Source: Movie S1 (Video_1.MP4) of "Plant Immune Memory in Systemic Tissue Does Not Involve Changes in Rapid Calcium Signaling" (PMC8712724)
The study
The authors ask whether calcium signalling in Arabidopsis leaves depends on the plant's immune status. They apply flg22, a bacterial flagellin peptide, to wild-type plants and to plants with altered levels of the calcium-dependent kinase CPK5.

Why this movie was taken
It is the wild-type-background example for local treatment. A peel of lower leaf epidermis from a 6-week-old plant expressing the sensor R-GECO1-mTurquoise is filmed by confocal microscopy. The single panel shows the R-GECO1-based calcium signal in false colour, from black/blue (low) through green and red to white (high). 200 nM flg22 is added at 10 min; a label marks the treatment. The clock is mm:ss, 00:00 to 50:00. The methods give one image every 4 s, though many file frames are repeats. Scale bar 100 µm.

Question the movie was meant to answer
Does cytosolic calcium in the epidermal cells change after flg22 is added, and if so when, where and in what pattern?

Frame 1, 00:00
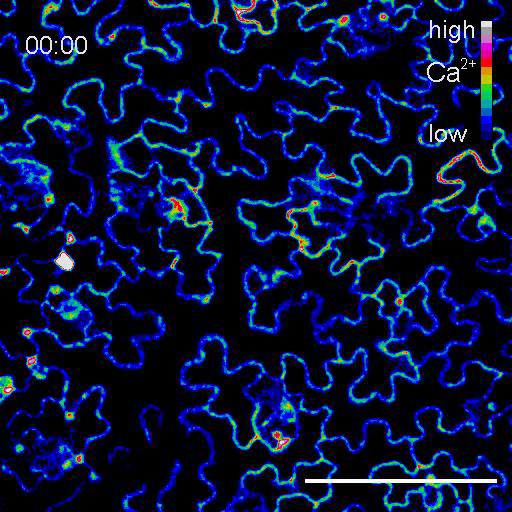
This is a peel of lower leaf epidermis, a sheet of interlocking, jigsaw-shaped pavement cells with small stomatal complexes scattered among them. A large vacuole fills each pavement cell and presses the cytosol into a thin layer against the wall, so the cytosolic sensor traces the lobed cell outlines and leaves the interiors dark. R-GECO1 brightens when it binds calcium, while the fused mTurquoise is calcium-insensitive and serves as a reference.

From other work, resting plant cells hold cytosolic calcium near 100 nM by pumping it into the wall and vacuole. When the receptor FLS2 and its co-receptor BAK1 bind flg22, calcium channels open, and kinases such as CPK5 are among the proteins that decode the rise. The experiment will test whether and how these cells respond.

Ten minutes before flg22, most cells are apparently at rest, with low signal along their margins. The sheet is not uniform: a few cell borders and compact spots read high, and one small body saturates the scale. Some spots are probably nuclei or cytoplasm pooled at cell corners, where more sensor could raise the signal if the display is not fully ratio-corrected. Others could be spontaneous calcium rises or stress from peeling; a single frame cannot separate these.

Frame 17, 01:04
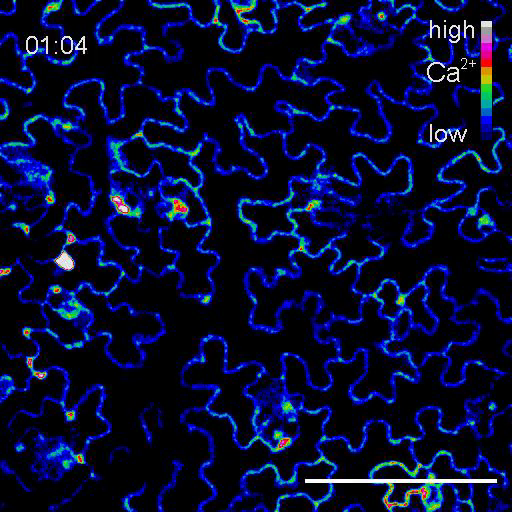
The whole sheet is settling: before any flg22, calcium along most margins sinks together, by about a sixth of the displayed level in the first minute, while single pavement cells fire brief rises on their own schedules. The border near the edge of the sheet that was high at the start falls within about 16 s and is near baseline by 32 s. A small cell nearby flares at about 00:32, and a lobe in mid-sheet flares at about 00:48; both subside within roughly 16 s. A cell group at the sheet's lower edge rises by 00:32 and is still partly high. Nothing spreads across the tissue.

The shared fall probably reflects recovery from peeling, mounting or the start of illumination, although focus settling or early bleaching could add to it. The fast falls of single cells fit short channel openings followed by pumping of calcium back into wall and vacuole.

This settles part of the earlier doubt: some high borders were transients. Several compact spots and the saturated body persist, so pooled sensor or a damaged cell is likelier there. A new bright spot beside the upper-left stomatal area could be calcium or streaming cytoplasm.

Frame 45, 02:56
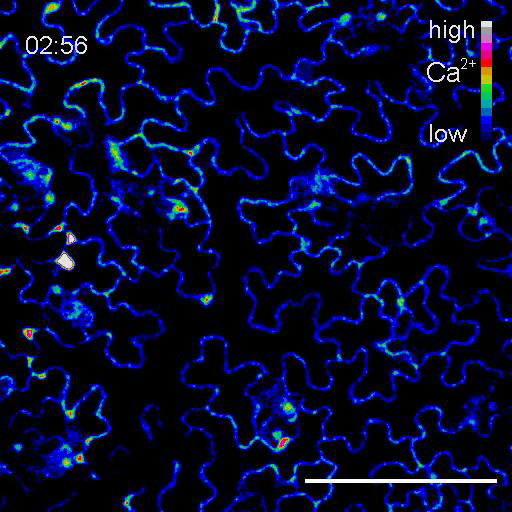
The sheet finishes settling as its margins reach a lower, steady level by about 02:10, roughly a third below the start on the displayed scale, and single pavement cells keep firing isolated calcium transients on top. A fall that stops this early fits recovery from handling better than steady bleaching. The group at the lower edge retreats to one hot spot by 01:36 and is near baseline by 02:00, a slower recovery than the 16 s flares. A lobe in the upper sheet, quiet at 02:24, is near the top of the scale at 02:40 and mostly down by 02:56. The rest of that border stays low, so the rise is local, probably because pumps and buffers clear calcium before it spreads through the thin cytosol. Weaker rises elsewhere also come and go without recruiting neighbours.

The bright spot beside the upper-left stomatal area fades in place between 01:04 and 02:00, favouring a calcium transient over streaming cytoplasm, though cytoplasm leaving the focal plane could look similar. The saturated body and several compact spots persist, still fitting pooled sensor or damage.

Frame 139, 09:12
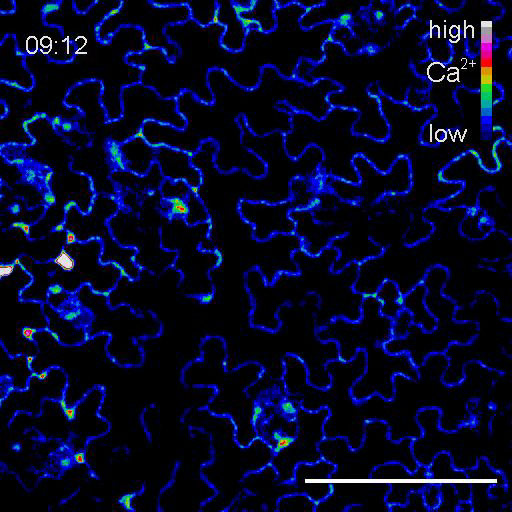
Single pavement cells are still firing out of step, and less than a minute before flg22 the sheet has neither a shared rise nor a travelling wave. The largest event is a pavement border above the upper-left stomatal area: it saturates by 04:24, stretches of the adjoining borders rise with it, and it is mostly down by 05:04. So background firing can reach the top of the scale for about half a minute and still stay local. The bright spot beside that stomatal area fires again around 04:08, about three minutes after its first flare, and is down by 05:04; repeated firing in one place favours real calcium rises. A neighbouring lobe rises at 06:08, and a junction above flares near 07:12 and again near 08:08 to 08:16 but is low by 09:12. Most margins drift slightly lower, so any shared rise after treatment should stand out.

Not all compact spots are static, which tempers the earlier reading of pooled sensor or damage. The small body beside the large saturated one drops and returns to the top of the scale before falling again, and another at the sheet's edge saturates by 09:12. These probably include real calcium changes, though moving cytoplasm could contribute. The large body stays saturated, so it says nothing about dynamics.

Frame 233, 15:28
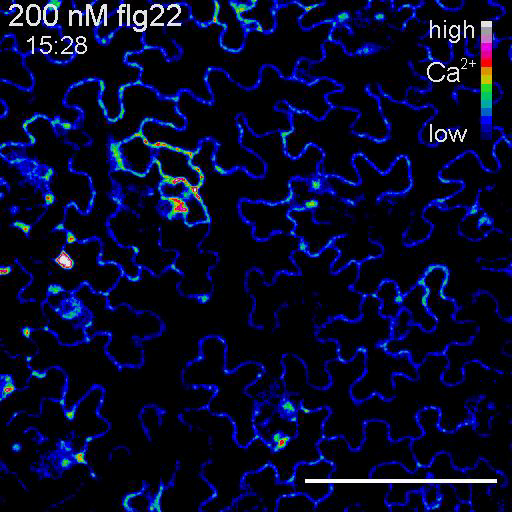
More than five minutes after flg22 was added, the epidermis shows no shared calcium rise, but one stomatal area has entered a sustained one. Elsewhere cells keep firing locally and out of step: a lobe above the lower stomatal area is high at 11:12, one in the upper sheet at 12:16, and one further left at 13:20, each brief. The stomatal complex near the right edge fires once at 11:44 and is mostly down by 12:16; a single early spike could be a first reaction or background. The border brightening at 10:16 near the sheet's edge was already raised before treatment, so flg22 did not start it.

The strongest candidate response is around the upper-left stomatal area. Small cells there jump between 14:16 and 14:24 and then stay raised for more than a minute, outlasting the 16 s flares. The borders beside and above them climb from about 15:00 and are high by 15:28, so the rise may be passing outward from the stomatal cells, though independent firing is possible.

In flg22-treated seedlings, calcium typically rises within a few minutes. Here, slow peptide access or uneven receptor sensitivity could probably delay or stagger responses, and one cluster cannot yet be fully separated from background firing.

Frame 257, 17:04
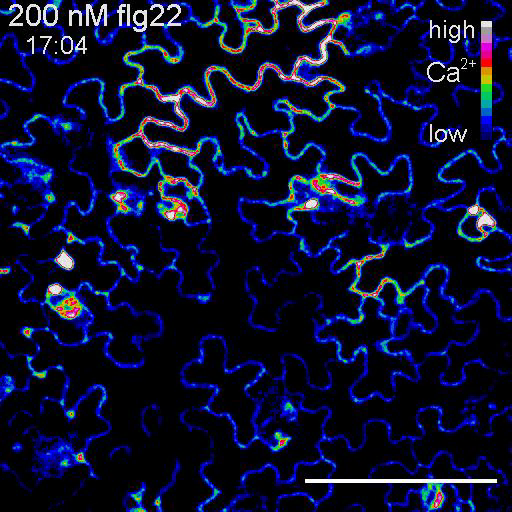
The epidermis now shows its first strong candidate response to flg22: about 6 to 7 minutes after addition, calcium rises at one stomatal site after another, and pavement cells follow. Small cells at the upper-left stomatal area stay high throughout. A stomatal complex toward the left edge joins from about 15:52, first in one of its cells, probably a single guard cell, and in its partner about a minute later. The right-edge complex starts at 16:08, again in one small cell, followed by the central area and a complex at the lower edge, both by 16:32. Large upper pavement cells rise only from about 16:40, and the border between them is near the top of the scale by 17:04; a pavement cell right of centre begins by 16:56.

Five separate stomatal sites leading the pavement cells supports reading the earlier cluster as the onset. The FLS2 promoter is known to be active in guard cells (PMC4246182), so those cells probably react first, although peptide entering near stomata could set the same order. Scattered starts argue against a single wave. Apart from the lower-edge complex, much of the lower sheet remains quiet. Without an untreated control, coincidence or a handling effect is less likely but not excluded.

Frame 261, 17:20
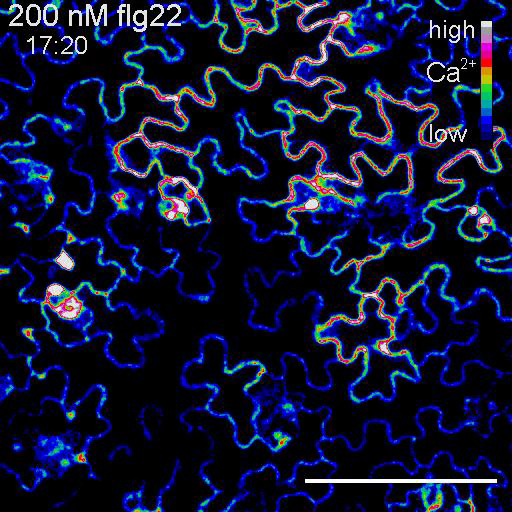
Calcium entry is now recruiting whole pavement cells, and the response is widening through the upper and right parts of the sheet. In one lobed cell right of centre, only the upper border is high at 17:04, but most of its outline is high by 17:12. By 17:20 the cells below and to its right are rising, while part of the border above has fallen. This sequence fits a signal relayed between neighbours, probably through plasmodesmata or RBOHD-derived ROS, a known CPK5-linked route.

Staggered FLS2 activation could look similar: borders in the upper right and toward the right edge climb together, from low to near the top of the scale in 16 s, without a clean front.

The left stomatal complex intensifies, whereas the upper-left borders ease, so cells are already at different phases of rise and clearance. Much of the lower sheet stays quiet, though one border by the lower stomatal area rises. Such broad recruitment makes coincident background firing much less likely, though a handling effect remains possible.

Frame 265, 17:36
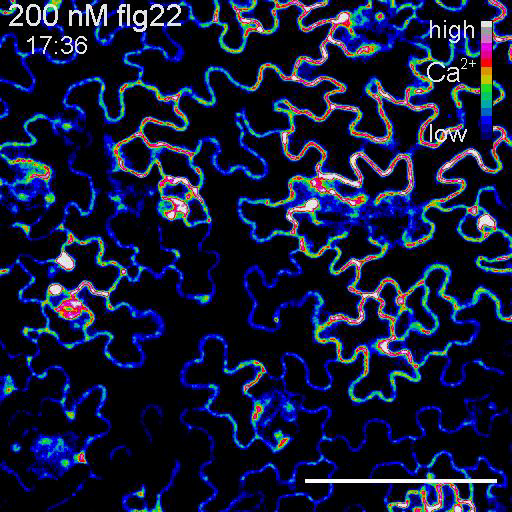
Calcium entry is now spreading outward from several separate foci while cells that fired earlier begin to recover. Around the lobed cell right of centre, the neighbour to its right rises further along its outline, and borders one cell beyond it climb from low to mid-scale by 17:36. That is roughly one cell's width in 16 s, or a few µm/s, which fits a local cell-to-cell relay better than synchronous activation. Graded FLS2 activation could still mimic it.

At the lower edge, the small pavement cells beside the stomatal complex saturate by 17:28, about a minute after the complex itself began to rise, while most pavement cells between there and the active region remain low. This distant focus again argues against a single wave, and its order fits stomatal cells leading their neighbours. Beside the left stomatal complex, the adjoining pavement border likewise peaks just as the complex eases. The handover from stomatal to pavement cells is therefore slow, probably because each cell must first cross its own threshold.

The long upper-left border falls to mid-scale, and the lobed cell's left side also eases, probably as pumps and exchangers outpace influx.

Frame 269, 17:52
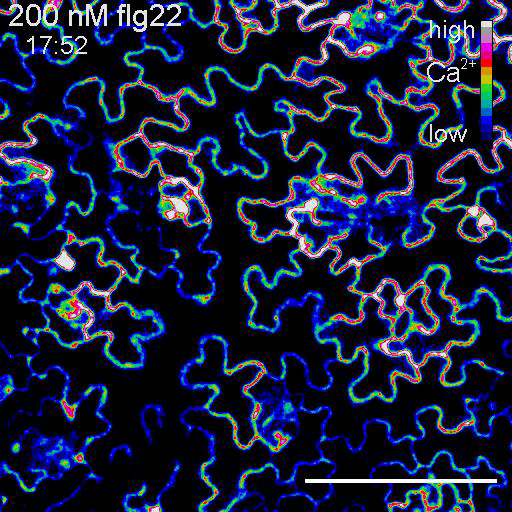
Calcium entry is still advancing from cell to cell and now reaches parts of the lower sheet that had been quiet. Below the lobed cell right of centre, the border leading to the next pavement cell is low at 17:36, climbs from the already active junction by 17:44, and is near the top of the scale by 17:52, with the rise continuing into the next lobe. Such spread is probably regenerative, because the signal stays strong as it travels.

Further down, a separate pavement border starts at one short stretch at 17:44, and the rise then runs along it at about 2 to 2.5 µm/s. That start has no visibly active neighbour, so new foci still arise while each one spreads along its own cell margins.

The left stomatal complex fades while calcium rises along the pavement borders beside and below it, strengthening the case that stomatal cells lead their neighbours. The lower-edge stomatal cluster also eases, whereas small cells at the upper left edge are still climbing. Most of the lower left remains low, so the response is still uneven.

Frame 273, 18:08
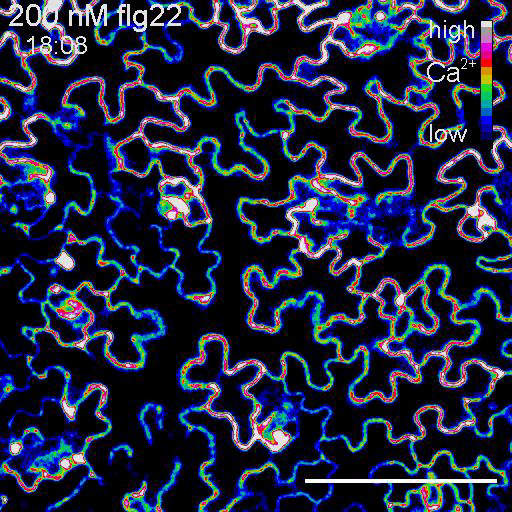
Calcium entry has now reached most of the epidermis, including the lower-left cells that had lagged. The pavement cell beside the lower central stomatal area fills around its outline, from partly raised at 17:52 to near the top of the scale over most of it by 18:08. In the lower left, one pavement lobe rises first at a cell corner, then along the adjoining border, again suggesting local spread. Borders in the upper-left corner also climb within 16 s, a separate recruitment far from these cells.

Stomatal cells do not always lead, which weakens the earlier reading: at the lower central area, pavement borders were already high before a small cell there saturated at 18:00.

Several compact spots in the lower left saturate as nearby borders rise, so they carry real calcium changes, probably in nuclei or thicker cytoplasm.

Recovery is patchy: the border above the left stomatal complex falls while the one below rises, and some left-hand borders remain low.

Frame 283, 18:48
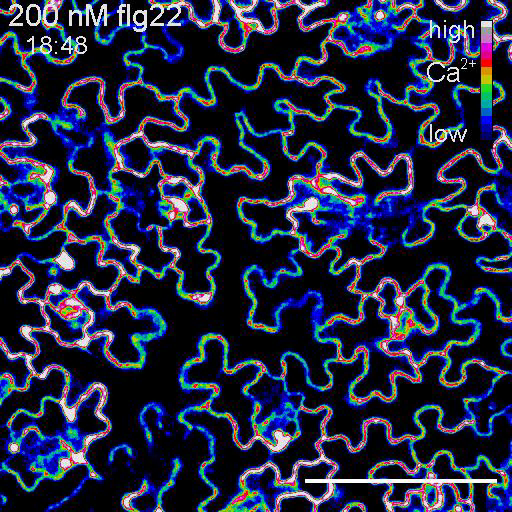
Calcium entry reaches the last quiet part of the sheet while cells recruited earlier clear theirs, so the epidermis responds as a staggered relay. The sheet as a whole peaks at about 18:24, when the right and middle are at or just past their maximum, and the left side is still climbing. On the left, borders near a stomatal complex brighten first. The rise then runs outward from an already active lobe below, through a corner, to margins that were low at 18:24 and are near the top of the scale by 18:48. Borders below the upper-left stomatal area also fill between 18:16 and 18:48. A cell group at the lower edge follows the border beside the lower central stomatal area, again fitting local spread.

Right of centre, small stomatal cells become high only by 18:40, after the pavement borders around them, so a fixed stomata-first order does not hold.

The pavement cell beside the lower central area stays high until about 18:24 and falls to mid-scale by 18:48, outlasting the 16 s background flares. Its incomplete recovery probably reflects continuing influx against pumping. Whether these cells will fire again is not yet visible.

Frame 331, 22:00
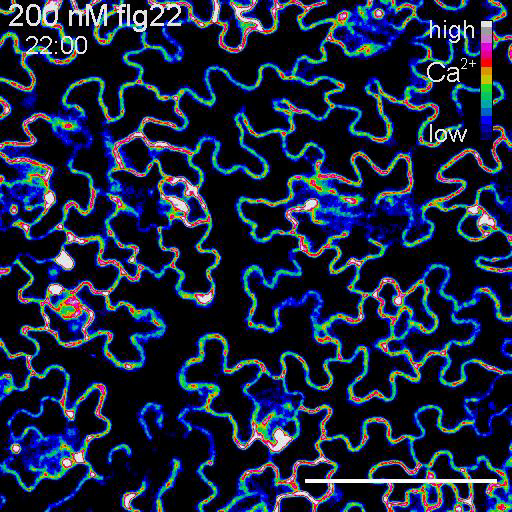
The epidermis holds its high calcium for two more minutes and then starts down: after a small dip near 19:10 the whole sheet rises slightly again to a second maximum at about 20:20, and falls clearly from about 21:00. More than a third of the sheet, scattered over many cells, peaks a second time between 19:54 and 21:00, so this second round is partly shared. Cells that started together probably pass through similar rounds of channel opening and clearance, although spread between neighbours could also align them.

The small stomatal cells right of centre show it most clearly. They peak at 18:48, are down by about 19:40, peak again at 20:48 and are down by 21:28: two rises two minutes apart. The pavement cell above the lower central stomatal area eases by about 19:00, climbs to a second peak around 20:20, then returns to mid-scale. The alignment is loose, because other cells peak a minute earlier or do not fire again.

Lower-left margins fall from near the top of the scale to mostly mid-scale by 22:00, yet the sheet still keeps about 70% of its rise on the displayed scale. Continuing influx probably offsets pumping, although slow clearance alone could contribute.

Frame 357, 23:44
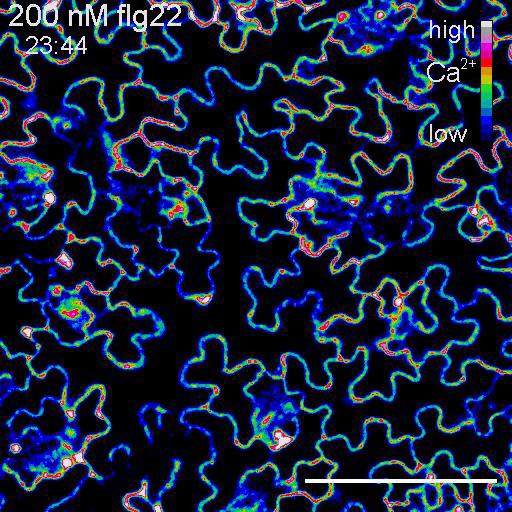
The epidermis is clearing calcium unevenly: the left and middle of the sheet lose more than a fifth of their remaining rise, the right about an eighth, so the slow decline comes from cells leaving their elevated state at different times. Small cells at the upper-left stomatal area step down from saturation at 22:00 to mid-scale by 23:12. Pavement margins below them fall from near the top of the scale to mostly low, close to baseline.

Clearance is interrupted by new entry. The pavement lobe below that stomatal area climbs again from about 22:40, peaks near its tip at 22:56 and is mostly down by 23:28, while a compact spot at the tip persists. The lower-left stomatal complex fades until about 23:28, then rises again by 23:44, as does a pavement border beside the bottom-left stomatal area.

Cells near baseline suggest that pumps and exchangers can restore low calcium once influx eases. The renewed rises probably reflect channels reopening under continuing FLS2 signalling, though flg22-independent background firing could contribute.

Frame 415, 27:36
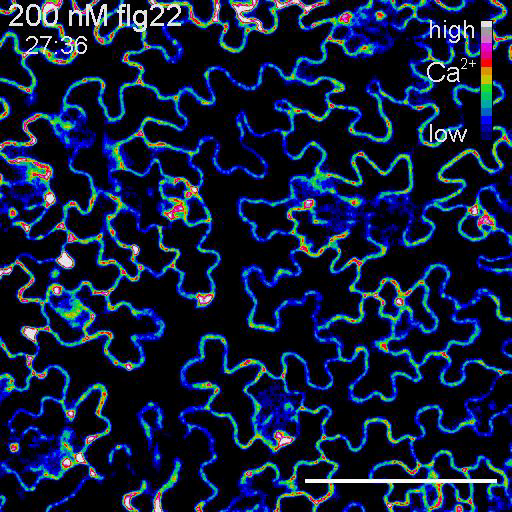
The epidermis pauses and then resumes its drift toward rest, while individual pavement and stomatal cells fire local calcium rises out of step. From about 23:40 to 25:20 the sheet as a whole does not fall, because renewed rises, most strongly in the middle of the sheet, balance the clearance elsewhere; the decline then continues. Margins around the central stomatal area and the small stomatal cells right of centre ease to mid-scale or lower by 27:36, so influx is probably waning relative to pumping.

On the left, margins between two stomatal complexes climb from low or mid-scale to high by 24:24. The upper part stays raised at 25:04 and has mostly cleared by 26:24, outlasting the pre-flg22 16 s flares. In the upper-left stomatal area, the adjoining pavement border peaks at 25:04 and the small cells at about 25:30, another case of stomatal cells not leading; relay or independent firing would fit. A lower-left lobe is high only at 26:56, and a border near the right edge only at 25:36.

These scattered repeats fit local channel reopening under continuing FLS2 signalling, although some could be returning background activity. Sensor bleaching could exaggerate the decline only if the display is not fully ratio-corrected.

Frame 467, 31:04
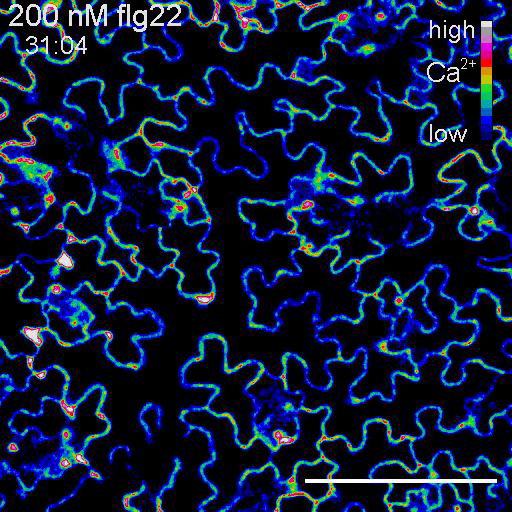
The epidermis has settled into slow decline with isolated repeat firing: calcium in most pavement margins drifts slightly below mid-scale, while a few cells still rise and clear on their own schedules.

The clearest repeat is in the small cells of the upper-left stomatal area. They are raised from about 27:00 to 28:16, down by 28:56 and through 29:44, near the top of the scale at 30:24 and mostly cleared by 31:20. These two rises peak about three minutes apart and differ in length, and the pair in the small stomatal cells right of centre was two minutes apart. A common clock is therefore unlikely; each cell probably reopens its channels when its own calcium stores, pumps and receptor input allow, and background firing remains possible.

Above the bottom-left stomatal area, a pavement corner climbs from about 28:30, saturates by 29:20 to 29:52 and then eases, reaching only a short way along its two adjoining borders. The stomatal cells near the right edge clear after 28:16, as do high margins at the lower edge. Regenerative spread is no longer evident, probably because FLS2-driven influx is waning.

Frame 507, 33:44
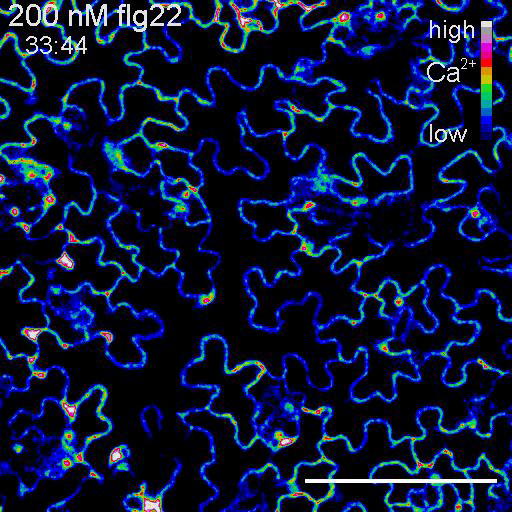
The epidermis keeps easing toward rest, with only local rises left on top of the decline. Margins near the right edge stay raised until about 32:48 and are low to mid-scale by 33:20. The lobe-tip spot left of centre leaves saturation after 32:00, and the lower-left stomatal complex also fades after a brief spot at 31:28. A junction in the upper sheet is high only at 32:48. Pumps and exchangers are probably gaining on influx that now persists at scattered sites.

Two compact bodies in the lower left behave differently. A lower-edge site that had already flickered up to saturation several times since about 15:30 swells by 32:00 and stays saturated. The other body emerges at the end of a faint cell arc from about 33:04 and is saturated by 33:44. Adjoining borders stay mostly low, so these are probably nuclei or thick cytoplasm moving into focus, although confined calcium rises remain possible, particularly at the site that keeps flaring. This tempers the earlier reading that saturated spots there carry real calcium changes: that holds best where nearby borders rise too.

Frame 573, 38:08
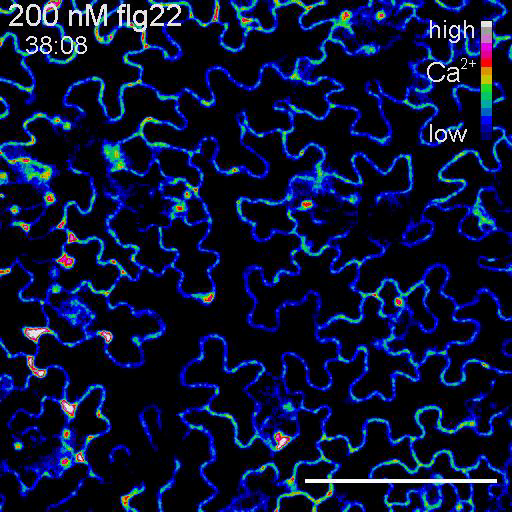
The epidermis moves further toward rest: most pavement margins are now low to mid-scale, and remaining calcium rises stay local. A compact spot in the stomatal area near the right edge dips by 34:24, saturates from about 35:28 to 36:24 and falls through 37:20 to mid-scale by 38:08, while most nearby margins stay low. A renewed channel opening followed by clearance would explain this. A high border beside the lower central stomatal area is down by 34:24, and the spot below the stomatal cells right of centre fades by 38:08. Pumps and exchangers probably now outpace most influx, although flg22-independent firing could supply some late rises.

The upper of the two compact lower-left bodies splits at 34:24, and one part shifts toward the lower-edge body, with a faint bridge between them at 35:28; by 36:40 both have shrunk to a faint arc and a short high border. This displacement fits cytoplasm streaming through the focal plane better than a calcium rise in place. Nearby, two corner spots enlarge and fuse into one saturated crescent beside low borders, probably pooled cytoplasm or local damage rather than a spreading signal.

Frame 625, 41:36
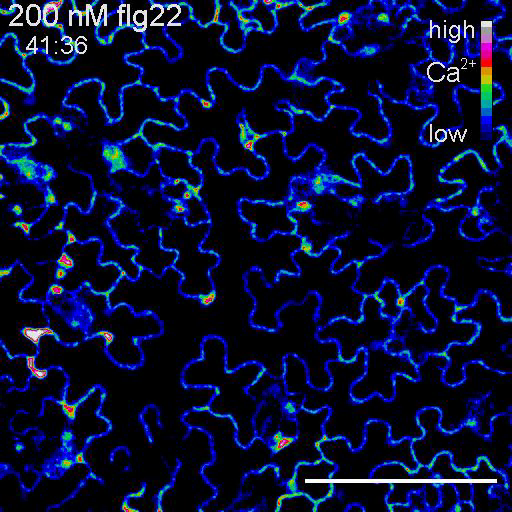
The epidermis is still clearing calcium about 30 minutes after flg22: margins keep falling at a slow, steady pace, and by 41:36 only about an eighth of the peak rise is left on the displayed scale. Pumping therefore still exceeds influx. Brief local rises continue on top, but far less often than ten minutes earlier.

These rises do not recruit neighbours. A pavement border below the central stomatal area is low at 40:32, high at two points by 41:04 and down by 41:36. A border at the right edge also peaks around 41:04, and a lobe in the upper sheet becomes high between 41:04 and 41:20. A corner at the lower edge, the same site as the earlier lower-edge body, saturates from 40:32 to 41:04, then eases. Such brief, unsynchronised flares resemble the pre-flg22 activity, so the sheet may be returning to background firing, although weak continuing FLS2 signalling could also drive them.

In the lower left, the body that had saturated the scale since the first frame dips below it, so it is not a fixed pool of sensor. The crescent and the enlarged corner body above it stay saturated beside low margins, still fitting pooled sensor or damage rather than signalling.

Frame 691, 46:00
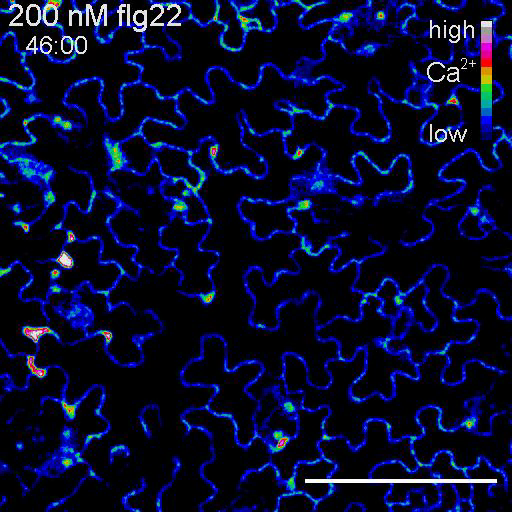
The epidermis loses more than half of its remaining calcium rise and by 46:00, 36 minutes after flg22, lies close to its pre-treatment level, so pumping still runs ahead of influx. Raised margins near the right and lower edges ease to low by 46:00. The upper-sheet lobe that was high at 41:36 is mostly clear by 42:24, and a border at the lower-left edge clears only after about 45:20. Local rises are now about as rare as before flg22, which supports a return to background firing.

The remaining activity is confined to compact sites and recruits no neighbouring cell. One lobe just right of the upper-left stomatal cells starts at 44:32, is high at 44:48, down at 45:20 and high again at 46:00. Isolated spots also appear at two other sites in the upper sheet. Firing twice in one place suits brief calcium rises, though nuclei and cytoplasm moving through focus remain possible.

The left-hand body that had been saturated from the start is back at the top of the scale by 42:24, dips through 43:44 and saturates again from 44:32. Confined calcium changes and moving cytoplasm both still fit.

